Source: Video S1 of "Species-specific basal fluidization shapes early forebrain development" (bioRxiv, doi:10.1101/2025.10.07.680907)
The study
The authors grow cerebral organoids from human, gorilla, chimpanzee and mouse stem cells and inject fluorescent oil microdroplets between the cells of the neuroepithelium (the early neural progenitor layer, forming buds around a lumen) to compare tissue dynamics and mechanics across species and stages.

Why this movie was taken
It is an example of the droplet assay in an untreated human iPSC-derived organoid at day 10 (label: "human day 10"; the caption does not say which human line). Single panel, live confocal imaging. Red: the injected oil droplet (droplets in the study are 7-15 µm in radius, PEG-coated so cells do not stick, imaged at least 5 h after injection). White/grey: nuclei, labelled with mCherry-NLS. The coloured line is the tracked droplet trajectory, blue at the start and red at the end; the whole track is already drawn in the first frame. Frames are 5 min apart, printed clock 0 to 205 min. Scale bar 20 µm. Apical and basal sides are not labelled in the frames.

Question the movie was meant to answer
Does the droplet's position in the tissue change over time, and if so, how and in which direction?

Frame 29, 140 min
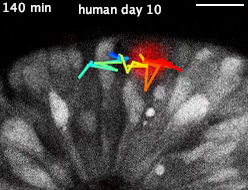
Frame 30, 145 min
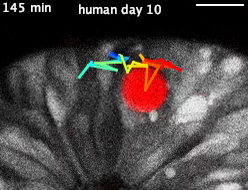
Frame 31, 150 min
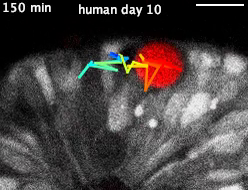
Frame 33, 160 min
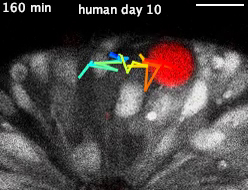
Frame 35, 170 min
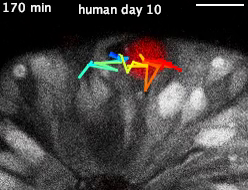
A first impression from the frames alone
A dark space under the basal surface stays open after the droplet leaves, so the droplet may slide in a cleft. Seen: from about 140 to 205 min a dark gap of roughly 10 µm, capped by a thin labelled rim, lies where the droplet began. It is visible in most frames, even when the droplet is a diameter away. Earlier, dark gaps also border the droplet (0-15, 75, 85 min), and the 90 min hop enters one. Elsewhere, vacated sites fill with labelled material within 5 min. Inference: the droplet may move within a fluid-filled slit left by injection or by detached basal processes. This would explain easy lateral motion, return from inward excursions, and near-spherical shape. If so, large hops here would report a local defect rather than bulk tissue fluidity. Unlabelled cells could also look dark.

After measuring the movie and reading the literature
A dark pocket lingers beside a moving droplet
Next to one oil droplet in one early human brain organoid, a dark pocket under the outer tissue surface is visible in most frames over 3.5 hours, but 8 of 10 large sideways hops of the droplet went mainly into labelled tissue rather than into the pocket.

Not testable here: this movie labels nuclei only, so whether the dark pocket is fluid, and whether injection made it, remain open. The test of sliding came out mostly against it.

Early human neuroepithelium is a packed sheet of long cells whose outer (basal) zone, in this study, is unusually loose. The first reader saw a dark space left under the basal surface after an oil droplet moved off and proposed that the droplet slides in a slit.

The dark space is real. With tissue straightened along its surface and the droplet and drawn track masked, a dark run 2-6 µm deep appears in the track region in 36 of 42 frames, median width 4.6 µm, maximum 12.6 µm. A clear rim caps it in 5 of 8 late frames profiled. The rest of the strip shows such runs in 6 of 42 frames, so they are rarer there but not absent. It is no shadow: it can lie 17-24 µm from the droplet centre and does not follow it (r=0.11).

Its history differs from the description. A dark slot already lies to the right of the droplet in frames 1-22. The droplet then occupies that area, and from frame 29 a gap lies to its left, over the starting site. One pocket or two cannot be settled: the gap falls below threshold in most of frames 23-28 and the droplet is almost out of plane in 24-25.

Only 2 of 10 large sideways steps entered dark space; 8 went mainly into labelled tissue. Of 7 smaller scorable steps, 4 entered mostly dark area. Newly entered area was no darker than the ring next to the droplet (23% versus 27%), though darker than distant tissue (11%). Most vacated area refilled within 5 min. Five-minute sampling could miss a gap that opened in between.

In Video S2, one of two moving human day-10 droplets shows a smaller rim-capped pocket on the side just left, in two frames. The gorilla and chimpanzee day-10 droplets show none by eye, but this is a weak control because the gorilla droplet barely leaves its site.

The source paper supplies the likely identity: electron microscopy and live dextran show large, changing, water-filled basal spaces in human day-10 buds, and the authors state that droplets reside in them. In what I opened, no single space is followed as a droplet enters and leaves. Figs 2, 3 and 5 and S2, S3 and S5 were not opened. Unlabelled cells remain the main rival. This is a modest example, in one droplet, of the authors' own mechanism; dextran together with a droplet is the missing control.

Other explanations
(1) Unlabelled or dim cells at the basal surface, about 25%. For: label varies between cells; dark runs at x 79-97 off the track; dark oval bodies below the droplet in frames 11-15. Against: the droplet enters and leaves the dark area within 5 min (31>32>33, 34>35>36), and the rim. Cell identity untested.
(2) Injection wound or detached basal processes as sole cause, about 10%. For: pocket beside the droplet from frame 1; off-track gaps fewer. Against: at least 5 h recovery; large spaces in TEM without droplets. Untested: no time-after-injection series.
(3) Optical shadow or out-of-plane droplet excluding tissue, about 4%. For: droplet often out of focus. Against: gap up to 24 µm away, r=0.11.
(4) Drawn-track or display artefact, about 1%: track masked and static.

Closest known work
Nearest: the source preprint 10.1101/2025.10.07.680907 (opened). Same tissue, spaces and permissive role. Left as new: following one space beside one droplet, and the hop-by-hop count (6 of 17 steps into mostly dark area; 2 of 10 large ones).
PMC9812792 (opened in passages): magnetic droplets and dextran in zebrafish presomitic mesoderm; more extracellular space goes with softer foam-like tissue. Same principle; no wandering droplet or residual pocket in the passages read.
PMC4309187 (opened in passages): review of nuclear crowding and passive nuclear movement in the ventricular zone; no pockets beside probes in the passages read.
PMC12633790 and PMC12325631: title and opening only.
The 8 searches returned no report of a droplet sliding in a residual sub-basal slit; several returned off-topic results, so this is weak evidence of absence.

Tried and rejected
A simple threshold for the basal surface dipped into open gaps; a robust quadratic fit replaced it. First droplet centroids were biased by the drawn track; circle fitting with the track masked replaced them. Small fits (radius under 20 px) were left out of the hop test. 'The gap is only the droplet's original footprint': rejected, a gap is beside it from frame 1. 'Hops favour dark space': not supported against the adjacent-ring baseline (23% versus 27%), though above the far baseline (11%). 'Large hops stay in the slit': rejected, 2 of 10. 'Shadow': rejected by distance and r=0.11. Steps are few and not independent; no p-value claimed.

